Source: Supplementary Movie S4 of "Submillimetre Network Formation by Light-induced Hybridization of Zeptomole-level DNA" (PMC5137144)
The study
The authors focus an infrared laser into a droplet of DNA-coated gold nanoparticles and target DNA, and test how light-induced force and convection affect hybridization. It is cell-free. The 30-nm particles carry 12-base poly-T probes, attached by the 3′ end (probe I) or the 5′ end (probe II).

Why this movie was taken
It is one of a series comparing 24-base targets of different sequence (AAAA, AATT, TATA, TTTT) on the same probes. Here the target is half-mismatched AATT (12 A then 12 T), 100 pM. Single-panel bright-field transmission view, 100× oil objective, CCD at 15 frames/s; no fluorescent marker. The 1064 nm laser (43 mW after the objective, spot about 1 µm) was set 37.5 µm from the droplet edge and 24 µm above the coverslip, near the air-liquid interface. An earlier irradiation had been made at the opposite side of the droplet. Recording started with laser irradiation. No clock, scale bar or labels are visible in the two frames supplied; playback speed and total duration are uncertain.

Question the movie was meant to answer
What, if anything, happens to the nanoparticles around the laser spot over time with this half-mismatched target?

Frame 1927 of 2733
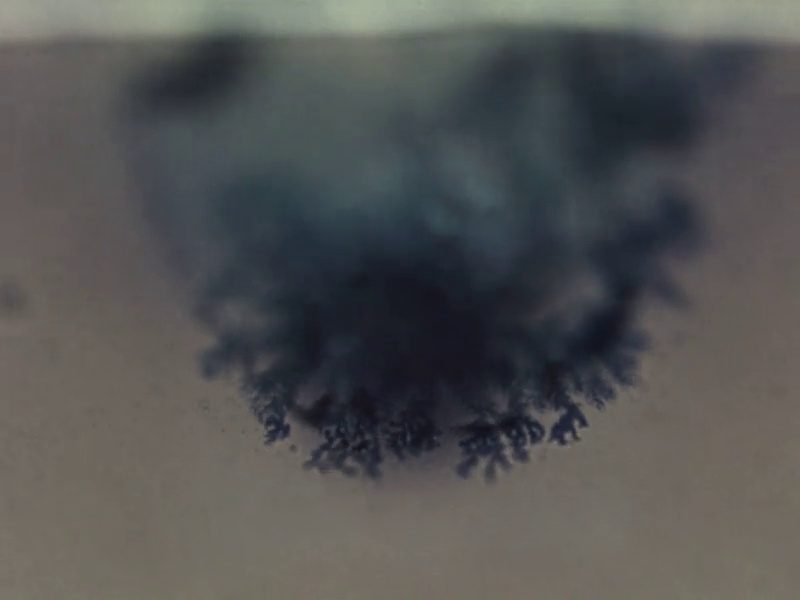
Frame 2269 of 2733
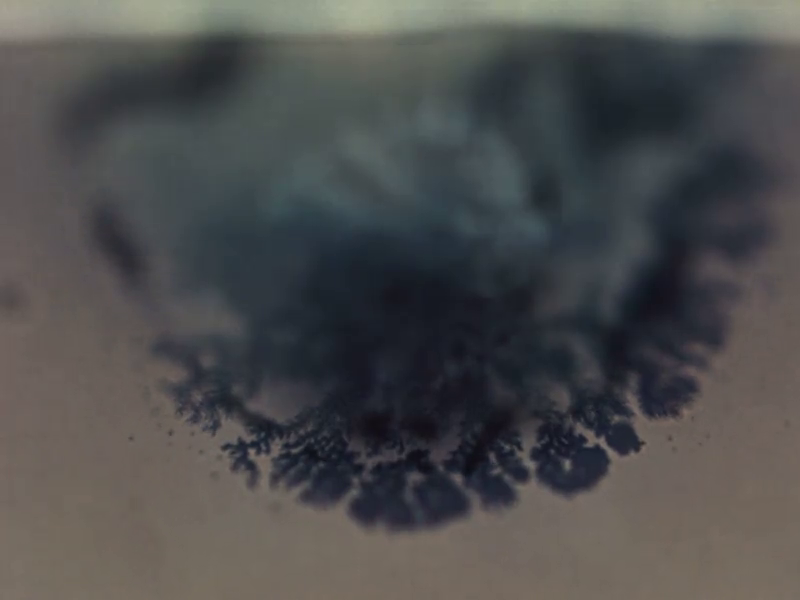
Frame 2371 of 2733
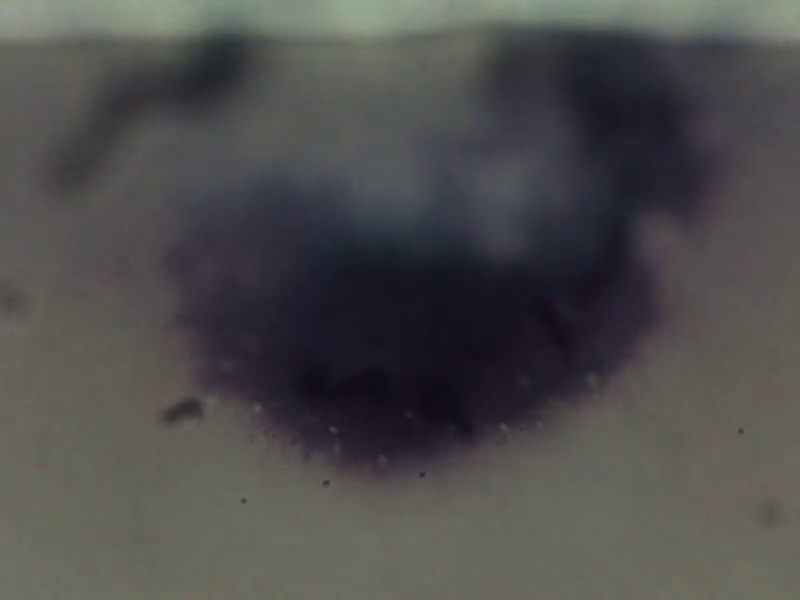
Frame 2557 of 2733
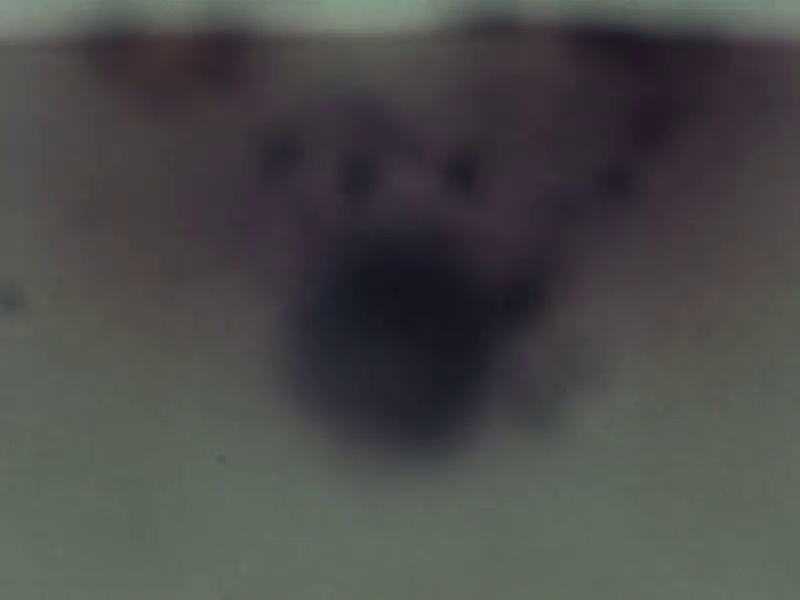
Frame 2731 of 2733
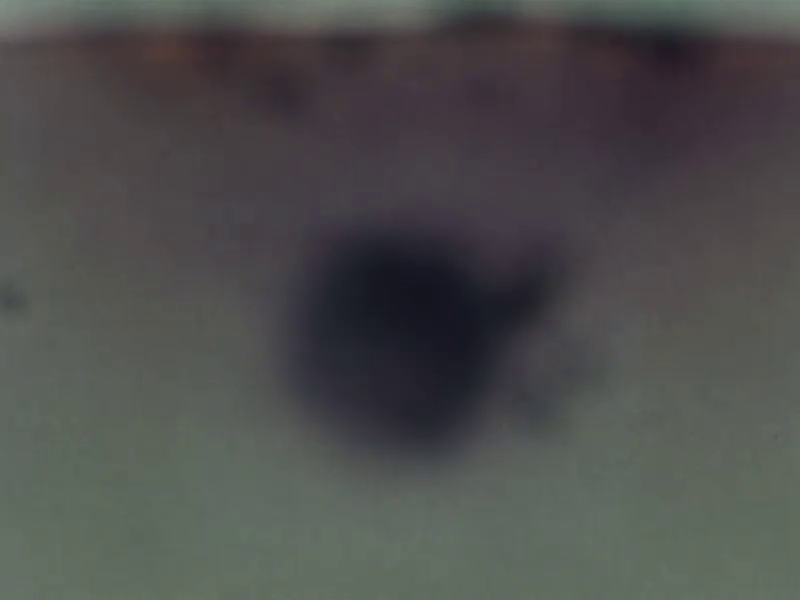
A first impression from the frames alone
Most of the aggregate loosens when the liquid should be cooling, the opposite of simple duplex melting. Seen: after the break the sheet shifts toward the dispersed-gold tint and turns to haze, while a core remains. Established: A–T duplexes become more stable, not less, as temperature falls. Inference: if the break is the laser going off, ordinary thermal control of AATT pairing predicts tightening or no change in the sheet, so contacts there probably depended on the drive itself, such as flow compression, optical forces, interfacial confinement or locally raised salt or particle concentration. This makes weak pairing a less natural explanation for the sheet than the notes suggest. It does not exclude pairing in the core, and cooling was not measured.

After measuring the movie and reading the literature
Laser-built gold network loosens when laser stops
In all four experimental movies, one for each target DNA, the dark gold network loses part of its touching-particle colour within seconds of the time when the laser should have gone off, which suggests, but does not prove, that many of its contacts depended on the laser.

What could not be tested comes first: no shutter log, temperature, warm laser-off or no-target control exists in these movies, so the cause of the loosening is inferred, from one movie per sequence.

The observation is real. In the AATT movie the blue-black network grows until frame 2301 and has jumped by the next sampled frame, 2306. Its dendrites fill in, turn purple and fade into haze, leaving a compact disc.

Gold colour reports spacing: coupled particles absorb red as well as green, separated ones mainly green. Total red absorption falls 41% between 2301 and 2501 while green stays constant, and red/green drops from 1.25 to 0.74 with a time constant near 4 s. Artificial blur does not change the ratio, and specks stay sharp beside the fading edge. The change is partial: the final ratio, 0.71, is about 60% of the way to dispersed gold, 0.36. Red and core absorption first rise briefly as the sheet shifts, and incoming red gold may contribute.

The break is very probably laser-off. Methods give 2.5 min on and 0.5 min off, and three equally long movies change at about 153 s. The TTTT movie ends 37 frames sooner and changes about that much sooner.

Sequence is the most informative comparison. The ratio falls in 4 of 4 movies: AAAA to 0.76, AATT 0.71, TATA 0.68, TTTT 0.71. TTTT cannot bind the T probes, but it is the weakest case: its aggregate is small, its fall begins slightly before the predicted time and partly rebounds, and a refractile branched object persists. Without a laser, AATT does not assemble at 100 pM or 1 uM, and the recipe supplies only about 0.05-0.15 targets per particle (inference).

The first reader's interpretation is therefore right in direction but too strong. 'Cooling should tighten' assumes the resting droplet lies below the linker melting point; with 12 A-T pairs per probe and scarce target, dispersal at rest is expected anyway. Which drive acts is not separated. DNA is not irrelevant: growth differs by sequence, and the paper says gold without DNA did not assemble.

The paper neither describes nor plots this phase; its figures end at 150 s. Laser-off release is known for other photothermal assemblies. What remains new is its appearance in a network presented as hybridized, which questions whether size or colour under the laser measures hybridization.

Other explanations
1. Weak or duplex pairing holds the sheet and is lost after laser-off (about 20%). For: each probe binds only 12 A-T pairs, so linker Tm may be near room temperature (rule-of-thumb inference; the paper quotes 53 C for 24 bases); pairing aided by locally high salt or concentration could be lost on dilution. This also undercuts the finding's premise that cooling must tighten. Against: TTTT, which cannot pair with T probes, also shifts (1 of 1 movie, weak), and cooling itself does not melt duplexes. Untested: warm laser-off.

2. Fresh red gold flows in and aggregate is exported (about 8% as main cause; contributory otherwise). For: the red edge band returns (edge green OD 0.26 to 0.54) and the sheet moves. Against: adding dispersed gold cannot lower red OD; export and import would have to balance in green during 2301-2501.

3. Defocus or interface movement (about 4% as full account). For: the interface jumps and sharpness collapses. Against: blur does not change the ratio; specks stay sharp.

4. White balance or camera response (about 3%). Automatic white balance is likely and the background itself drifts (R 115 to 98, G 106 to 107, 2301-2501). Referencing cancels gain but not gamma or dark-floor effects, so exact ratios are approximate.

5. Laser not off: about 7% including all unlogged alternatives; shared timing and Methods speak against it.

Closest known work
NEAREST OPENED: PMC8901786 (passages): laser-heated graphene oxide assembles silica beads and releases them when the light goes off, repeatedly. Same: drive-dependent photothermal assembly and off-release. Different: no DNA, no gold, no plasmon colour.

PMC5978171 (opened, passages): review describing Lin et al. 2016, reversible laser-driven thermophoretic assembly of gold nanoplates. Same: plasmonic particles, reversal after the laser is turned off. Different: CTAC coating, heated substrate, no hybridization claim.

PMC11240255 (opened, passages): DNA-coated gold aggregates when cool and redisperses under laser heating; opposite sign.

PMC11877512 (opened, passages): same group; laser assemblies of DNA probes, called dissipative, form with matched, mismatched or no target. Passages read do not report laser-off loosening.

PMC12395481 (search abstract only): photothermal dissolution of DNA-gold crystals; opposite sign.

PMC9464242 (opened, no matching passage): interfacial optical binding.

LEFT AS NEW: partial laser-off blue-shift of a network presented as DNA-hybridized, in 4 of 4 movies including the non-matching target.

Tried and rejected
Defocus as whole cause: rejected by simulated blur and near-constant green OD. White balance as cause: suspected from a check, reduced by background referencing. Laser light leaking into the camera: the integrated ratio hardly moves from 2301 to 2311 (1.251 to 1.241), rejected. Sequence-dependent loosening rate: tau 2.6-4.5 s, one movie each, different aggregate sizes and a noisy S6, not claimed. 'Most of the aggregate disperses': not claimed, since the ratio goes only 56-64% of the way. Diffusion coefficient from edge blur: not attempted, vertical motion confounds it. Literature searches found no report of this phase.

